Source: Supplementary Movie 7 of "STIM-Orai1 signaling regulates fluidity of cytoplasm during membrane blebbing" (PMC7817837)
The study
The authors film human colorectal carcinoma DLD1 cells, which form and retract membrane blebs (rounded protrusions of the plasma membrane), and test how the cytoplasm, calcium, the endoplasmic reticulum (ER) and the actin cortex take part in the bleb cycle.

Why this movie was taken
It is a drug test of how actin relates to contact sites between the ER and the plasma membrane. A live DLD1 cell expresses GFP-E-Syt1 (green, used as a marker protein of ER-plasma membrane contact sites) and Lifeact-RFP (red, labels actin filaments). Latrunculin B, which inhibits actin polymerization, is added at time 0; the stated dose differs within the paper (1, 5 or 10 µM). Single panel, confocal fluorescence. The printed clock is relative to drug addition and appears to read minutes:seconds, from -57 s to 05:18; with 73 frames this is about 5 s per frame (calculated, not stated). Scale bar 10 µm.

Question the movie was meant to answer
Do the E-Syt1 signal, the actin signal and the cell's protrusions change after actin polymerization is blocked, and if so how, when and where?

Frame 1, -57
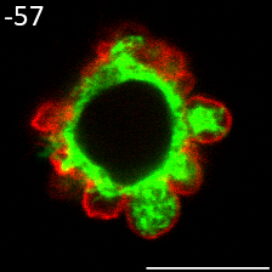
This DLD1 cell carries about half a dozen blebs around its nucleus, most of them lined by an actin cortex, so before the drug the bleb cycle still has the machinery it needs. In blebbing cells generally, myosin-driven tension in the cortex pressurizes the cytoplasm. Where membrane comes away from cortex, fluid pushes it out bare; actin then reassembles beneath it and myosin pulls the bleb back. E-Syt1 is anchored in the ER and can tether it to plasma-membrane lipids, in a calcium-sensitive way, so its position shows where ER lies and where contacts could form.

Here E-Syt1 packs the ER around the unlabelled nucleus and extends into some blebs. One large bleb is filled by an ER meshwork almost to its Lifeact rim. Its neighbour holds a compact ER mass, mostly set back from the cortex but reaching it by a few points, possibly contact sites, though light microscopy cannot prove tethering. Another bleb has a clear actin rim and little ER, so a cortex can be present without ER filling the bleb. The continuous rims probably mark blebs past early expansion, but one frame cannot show direction.

Latrunculin B, which sequesters actin monomers, will test whether blebs and ER position depend on continued actin assembly.

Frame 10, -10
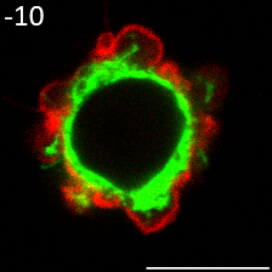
Still without drug, the cell forms, lines and retracts blebs, setting the baseline for latrunculin. No bleb is followed through a whole cycle, but retraction takes tens of seconds. The three ER-varied blebs with continuous Lifeact rims all shrink or begin to. The low-ER bleb collapses into a dense actin clump, and the one beside the nucleus with the compact ER mass crumples by about -26, its ER already mostly gone. Myosin contraction probably crowds the existing cortex into less membrane.

In the large ER-filled bleb, ER withdraws toward the nucleus well before the rim follows, opening an ER-free gap under a cortex that becomes pointed. Any contacts there did not hold the ER at the rim; perhaps they release, or the ER is drawn back with the cytoplasm.

At the opposite end, a bleb still enlarging slightly until about -45 already gains a sharp rim, so a continuous rim need not mean that growth is over. Its Lifeact then brightens by roughly a third to a half as its ER thins to one strand.

New blebs swell elsewhere. One, visible from -20, has faint Lifeact and a few ER strands, so ER can enter early.

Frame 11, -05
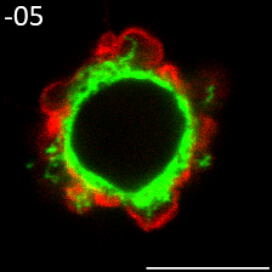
Five seconds before latrunculin, the blebs remain out of step with one another, and ER and cortex still move partly independently. In the large bleb whose ER withdrew first, the rim now moves in while the dense ER hardly changes, so the cortex has started to follow. A thin ER strand stands out in the gap, pointing toward the cortex's sharp tip. It could be a tubule left behind by the retreating mass or one extending outward. It is unlikely to be pulling the cortex in, since the tip points away from the cell.

The bleb at the opposite end of the cell, which has been settling slowly since about -20, flattens unevenly as myosin probably shortens the cortex. Yet its ER tubule bends and reaches closer to the rim, so ER need not leave before retraction starts.

Elsewhere, ER pieces appear or brighten at two edges where Lifeact is faint. They may lie in expanding blebs with little cortex, or have moved into focus; five seconds cannot separate these.

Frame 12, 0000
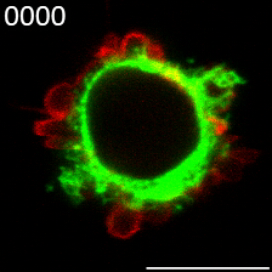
At drug addition the cell still assembles cortex. A bleb on the flank, swollen but rimless 5 s earlier in what is probably the same place, now carries a thin, broken Lifeact edge around ER loops, where only a strand lay before. Round blebs beside the nucleus and at the former site of the large retracting bleb carry continuous rims, so latrunculin has no clear effect yet.

Nearly every bleb has changed, though, the nucleus has shifted and lost its pointed corner, and several blebs look flattened or spiky. Lifeact is also dimmer and E-Syt1 brighter overall. This is far more than earlier five-second steps produced, so recording probably paused, or the cell was jolted or its focal plane moved while drug was added. Blebs cannot be matched reliably, and the dimmer Lifeact cannot be credited to latrunculin.

ER and cortex are still distributed unevenly. The rimmed bleb near the thickest ER is almost empty of E-Syt1. The scattered ER pieces on the opposite flank now appear as a network joined to the perinuclear ER, suggesting they were parts of continuous ER cut by the optical section.

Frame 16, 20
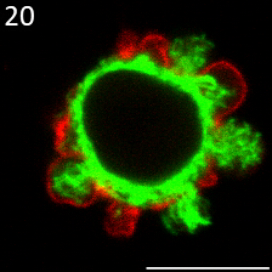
The cell finishes lining its older blebs in the first seconds after latrunculin, but makes new blebs that get no rim. By 05 the ER-looped flank bleb, whose Lifeact edge was broken at 0000, has a bright continuous rim, and so has an ER-bearing bleb on the opposite flank. Cortex assembly was therefore probably still possible at that point, although the section also changed between these frames.

One ER-filled protrusion on the flank grows steadily from 05. A second swells beside the upper rimmed blebs from about 10, and a third bursts out by 15 next to the end of a Lifeact crescent, extending roughly 3 µm by 20. Pressurized cytoplasm probably escapes through gaps in the cortex and carries ER along, which needs no new actin filaments. All three hold only faint, even Lifeact. This strengthens the earlier suggestion that ER with faint Lifeact marks expanding blebs.

In the large rimmed bleb, ER pulls back toward the nucleus while its rim retracts only about 0.4 µm, as before the drug. Existing filaments persist; whether the new blebs can build a cortex is the real test.

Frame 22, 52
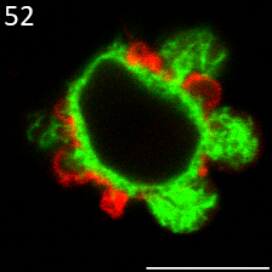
By 52 s the cell's blebs have split into two populations, the pattern expected when existing actin can still contract but little new cortex forms. The older rimmed blebs shrink: the large one's rim draws in about 2 µm and it loses about a quarter of its width as its ER withdraws into the perinuclear layer, and others crumple into dense Lifeact clumps. Myosin is probably still compacting filaments made before the drug, since latrunculin removes free monomers and does not directly stop myosin.

The three ER-filled blebs present at 20 do not retract. Two enlarge, one holds its size, and all show only faint Lifeact at their edges, whereas in an undrugged cell of this study a new bleb gains a patchy rim within about 15 s. A fourth ER-bearing bleb emerges from about 36 to 41, beyond a Lifeact band left at its base. Contracting blebs may be pushing cytoplasm and ER into these weak sites as the perinuclear ER thins and the nucleus turns angular.

E-Syt1 now lies in over a quarter of the cell's outermost half-micrometre, against 1 to 3 per cent before the drug. ER reaching these edges therefore needs no visible cortex, but contact remains unproven.

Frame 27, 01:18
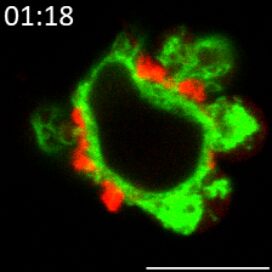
Pre-drug actin keeps contracting without being replaced: the last two clearly hollow rimmed blebs, on opposite flanks, collapse into dense Lifeact clumps by 01:18, and no new bright rim forms. The clumps lie against the perinuclear ER, and the nucleus becomes indented beneath those on one flank, perhaps because contracting actin or redistributed cytoplasm presses on it.

The ER-filled blebs still do not retract, more than 50 s after most of them appeared. The one at the nucleus's broad end keeps widening, the one on the upper flank resolves into two adjoining domes from about 01:02, and another small ER-bearing protrusion rises at the nucleus's narrow end. This supports failed cortex rebuilding.

Inside two of these blebs, the ER now condenses while the outer edge stays rounded. In one, a lobe separates from the main mass around 01:02; in the other, ER packs distally but still approaches the edge at its tip. ER can therefore pull away from the edge without bleb retraction, perhaps through cytoplasmic flow or lost contacts. The vacated spaces contain diffuse, weak Lifeact, so the faint edge signal noted earlier is probably largely soluble reporter, not thin cortex.

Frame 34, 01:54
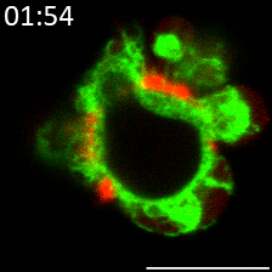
Residual actin keeps contracting while ER reorganizes inside bare blebs and, for the first time, lines a stretch of their edge. At the nucleus's broad end, the surface beside the dense ER mass swells from about 01:39. By 01:54 E-Syt1 traces it as a thin line several micrometres long, separated from the perinuclear ER by pockets of diffuse Lifeact. In the adjoining bleb, the loose ER piece becomes a strand spanning to the edge and spreading along it. Flattened ER probably lies against the membrane where no bright cortex stands between them, making contacts more plausible, though unproven.

The outcome is local: in another bleb, ER compacts into a smooth ball by 01:39, leaving cytoplasm around it, perhaps because it lost its attachments.

The two actin clumps above the indented nucleus draw from roughly 3 to 2.3 µm apart, consistent with continuing myosin contraction. The indentation deepens until about 01:28, then looks shallower as the nucleus's narrow end drops out of the section by 01:34. The opposite flank's Lifeact dims over the same period, perhaps from disassembly, but a focal shift may contribute to both.

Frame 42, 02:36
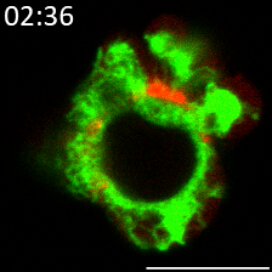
Blebs still do not retract or rebuild bright cortex, while their ER increasingly gathers into dense bodies. In the upper-flank bleb, a loose ER loop condenses into a ball by 02:15. It then meets the neighbouring ER mass, and by 02:36 is no longer separate, perhaps absorbed or out of focus. That neighbour loosens into a meshwork around 02:10, then compacts, leaving diffuse Lifeact between it and the membrane. Its rearrangement therefore needs no visible cortex; fusion, membrane adhesion or cytoplasmic flow might drive it.

E-Syt1's edge lining at the nucleus's broad end persists only in part. It thickens around cytoplasmic pockets on one side as the bulge extends about 1 µm and the dense ER becomes a wedge reaching the edge; the adjoining edge strand shortens. Any contacts are thus probably local and changeable.

The paired actin clumps merge into one block, consistent with further contraction. The opposite flank's clump fades sharply between 02:00 and 02:10, but the ER pattern there changes too, so focus may explain much of its loss.

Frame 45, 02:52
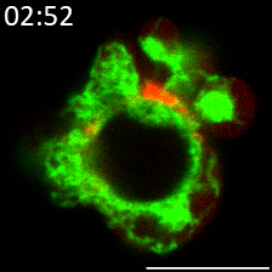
In the large bare bleb beside the nucleus's broad end, the ER now rounds up and pulls free. Its thin projection to the bleb edge shortens first, after 02:41. The broad link to the perinuclear ER is then lost from view between 02:47 and 02:52, leaving a ball in diffuse Lifeact. The bleb stays spherical, so ER compaction is not cortical retraction. Lost anchorage, ER fusion or flow could drive it; the link may persist out of focus.

E-Syt1 elsewhere still reaches the edge. The dense wedge withdraws after 02:47, leaving ER patches at the rim, while a nearby strand lengthens along it. Some ER may be held there while the rest moves away.

On the opposite flank, an ER-filled bulge advances about 1 µm relative to the nucleus as a Lifeact patch at its base fades, perhaps where residual cortex weakened. The contracted actin block persists, but no bright cortex forms around these blebs.

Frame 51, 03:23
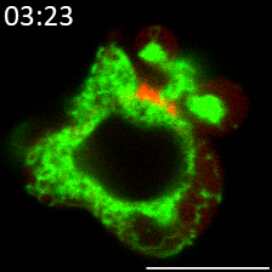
On the flank opposite the contracted block, the last residual actin fades steadily and is almost gone by 03:23, while the cell keeps yielding there. The ER-filled bulge, already moving out before 02:52, advances roughly another 1.5 µm and the nucleus extends a pointed corner toward it. Since the advance began while some actin remained, a weakened rather than absent cortex may be enough, with contraction elsewhere supplying the pressure, although the blurred nuclear edge at 02:52 suggests a focal change contributes. The actin block itself loses its continuous tail, leaving a separate small clump beside it, so bright Lifeact is now confined to remnants.

ER behaviour still differs by site. In the large bare bleb, strands near the ball disappear by about 03:08 and the ball elongates toward the cell, while the bleb stays round. At the nucleus's broad end, the dense wedge shrinks back, but E-Syt1 forms a thin, nearly continuous line along several micrometres of edge, clearest from 03:13. Fine tubules cross the cytoplasm, one reaching the edge at 03:18. ER can thus persist or spread beside membrane without visible cortex, though contact remains unproven.

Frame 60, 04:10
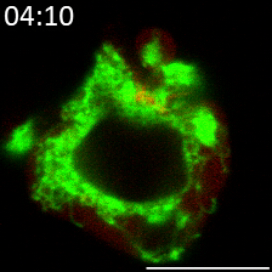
The bare blebs begin losing their separate shapes, without the bright cortex of normal retraction. Between 03:55 and 04:05 the notch between the large ball-containing bleb and the neighbouring cytoplasm disappears. The ER ball shifts into this shared bulge, and by 04:10 the bleb's outer edge lies roughly 1.5 µm further in, while the neighbouring edge has moved out by about as much. Contents therefore seem to pass from one to the other, more than a focal shift alone would explain. Probably residual actin no longer holds the bleb's neck narrow, so membrane tension and cytoplasmic flow smooth the two together. The last actin block meanwhile thins and dims, consistent with disassembly outpacing assembly.

E-Syt1's long edge line at the nucleus's broad end breaks up. From about 03:44, ER withdraws along one side, leaving several micrometres of edge facing diffuse Lifeact, while bright ER patches persist at the tip. Just inside them, a rounded area that excludes part of the Lifeact becomes distinct, perhaps a vacuole.

ER compaction spreads: the loose meshwork beyond the actin block becomes a dense mass by 04:10. Another dense body sharpens on the opposite flank, where a blur at 03:23 suggests it moved into focus.

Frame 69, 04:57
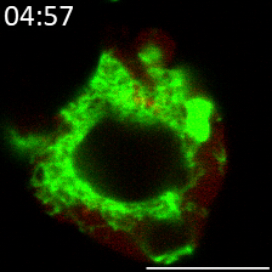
ER compaction proves reversible and local once little filamentous actin remains. The dense mass beyond the actin block, which I described as condensing by 04:10, opens back into a meshwork and by 04:57 merges with the perinuclear ER. The block itself breaks into faint specks, consistent with continuing disassembly; the diffuse Lifeact hardly dims, so bleaching is an unlikely cause. The ER ball in the shared bulge stays compact, fluctuates in size and ends elongated and two-lobed against the neighbouring ER; tumbling through the optical section, or fusion, could explain this.

At the nucleus's broad-end tip, E-Syt1-bearing ER wraps the rounded, Lifeact-poor compartment, now about 4 µm across, on both sides at 04:31 to 04:42. The side strands then fade while the edge patches join into a bright line about 3.5 µm long, so ER collects where the compartment meets the membrane. Most adjoining edge still faces diffuse Lifeact. Local contacts are plausible but unproven.

The bulge's flank stays smooth, and the bleb above it stays round as its ER dims and retreats toward the base. On the opposite flank, the seemingly isolated ER body links to the perinuclear ER by 04:26, then blurs, so it was probably never detached.

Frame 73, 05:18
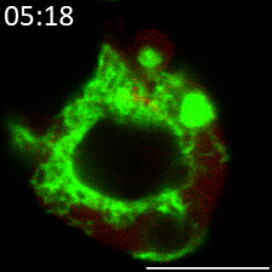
Five minutes into latrunculin, the cell still extends E-Syt1-bearing ER along its edge without a visible actin cortex. At the nucleus's broad end, the E-Syt1 line lengthens, mainly after 05:08, from about 3.5 to 6 µm, and smooths along the cell's curve. ER probably spreads against the membrane there, making contacts more plausible but unproven. The rounded compartment still lies just inside and was there before the line, so ER may instead be squeezed between it and the membrane.

The two-lobed ER body in the shared bulge rounds up by 05:18, as a cohesive membrane mass might, though rotation is possible. ER in the round bleb above fluctuates, then compacts again, reversing its earlier dimming.

Only weak Lifeact specks remain, and that bleb neither retracts nor builds a rim. Across this movie, loss of filamentous actin accompanies stalled bleb cycling and a lasting rise in E-Syt1 near the edge, from 1 to 3 per cent of the outermost half-micrometre before the drug to mostly a quarter or more afterwards, while the sites occupied keep changing. One cell without a vehicle control cannot prove cause.

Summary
In blebbing cells generally, cortical tension drives cytoplasm out where membrane lacks cortex, and new actin then retracts the bleb over about 1 to 2 minutes (PMC4632591). Before latrunculin, this DLD1 cell did this throughout: rimmed blebs crumpled within tens of seconds, one bleb's rim sharpened and brightened, and new blebs swelled (-57 to -05). In one large bleb, ER withdrew before its rim.

Around drug addition, blebs could still gain a rim: a probably rimless bleb at -05 had a partial one at 0000 and a continuous one by 05. ER-filled blebs that emerged from 05 to about 00:41, and a smaller one by 01:18, built none and did not retract normally. Older rims collapsed into Lifeact clumps, probably because myosin compacted existing filaments. The upper-flank clumps merged by 02:36, the opposite flank's actin was almost gone by 03:23, and only specks remained by 05:18.

Without visible cortex, ER reached much more of the edge but kept reorganizing. It condensed into dense bodies in some blebs (01:39 onward), some reversibly, while E-Syt1 lined the edge at the nucleus's broad end (01:54, 03:23), broke up by 04:10 and re-formed as a line of about 6 µm by 05:18. One large bleb merged into a shared bulge around 04:05.

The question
The movie answers partly. Actin changed clearly: continuous rims at -57 and 05 became clumps by 01:18 and specks by 05:18. Protrusions changed too: those arising after 05 persisted without bright rims, and bleb cycling stalled. E-Syt1 near the edge increased: it occupied 1 to 3 per cent of the cell's outermost half-micrometre before the drug, about a fifth by 20 s and mostly a quarter or more from then to the end. The exact share depends on the threshold, the rise does not. Its sites kept changing, leaving the edge in ball-containing blebs but lining it at the nucleus's broad end. E-Syt1-bearing ER can therefore lie at the edge without visible cortical actin. Contact is not proven, since contact sites average about 100 nm and conventional live imaging does not resolve them (PMC6408583), and a thin cortex could go undetected. Part of the rise may reflect bleb stage, because undrugged blebs also hold ER at their edge before their cortex forms, or a rise in calcium, which expands E-Syt1 contacts in other cells (PMC6408583). One cell, no vehicle control, a jump around drug addition and focal drift prevent firm attribution to latrunculin.

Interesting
First, ER in several bare blebs condenses into smooth, dense bodies, and one mass later reopens (04:10 to 04:57). This could mean actin or membrane anchorage normally keeps ER spread, or that ER swells or stacks as E-Syt1 is overexpressed; in plants, stacked ER made by an overexpressed ER protein is likewise rounded, mobile and reversible, though over days (PMC8430881). I am confident of the compaction, unsure of its cause. A luminal ER marker, photobleaching, electron microscopy and vehicle controls would test this.

Second, the final E-Syt1 line curves around a rounded compartment, about 4 µm across, that excludes much of the Lifeact. It becomes distinct between about 03:28 and 04:10, before the line forms, and ER wraps its sides at 04:31 to 04:42. It may be a vacuole pressing ER against the membrane, rather than E-Syt1 tethering spreading it. Confidence in the order is good, in the cause low. Membrane and endosomal dyes, TIRF or electron microscopy, and a tethering-deficient E-Syt1 could separate these.

Third, the nucleus becomes indented beneath contracting actin clumps, most deeply at about 01:28, suggesting residual contraction deforms it. Confidence is low to moderate, since its narrow end then leaves the section and its sectioned area keeps shrinking. Volumetric imaging with and without blebbistatin would test whether myosin is needed.

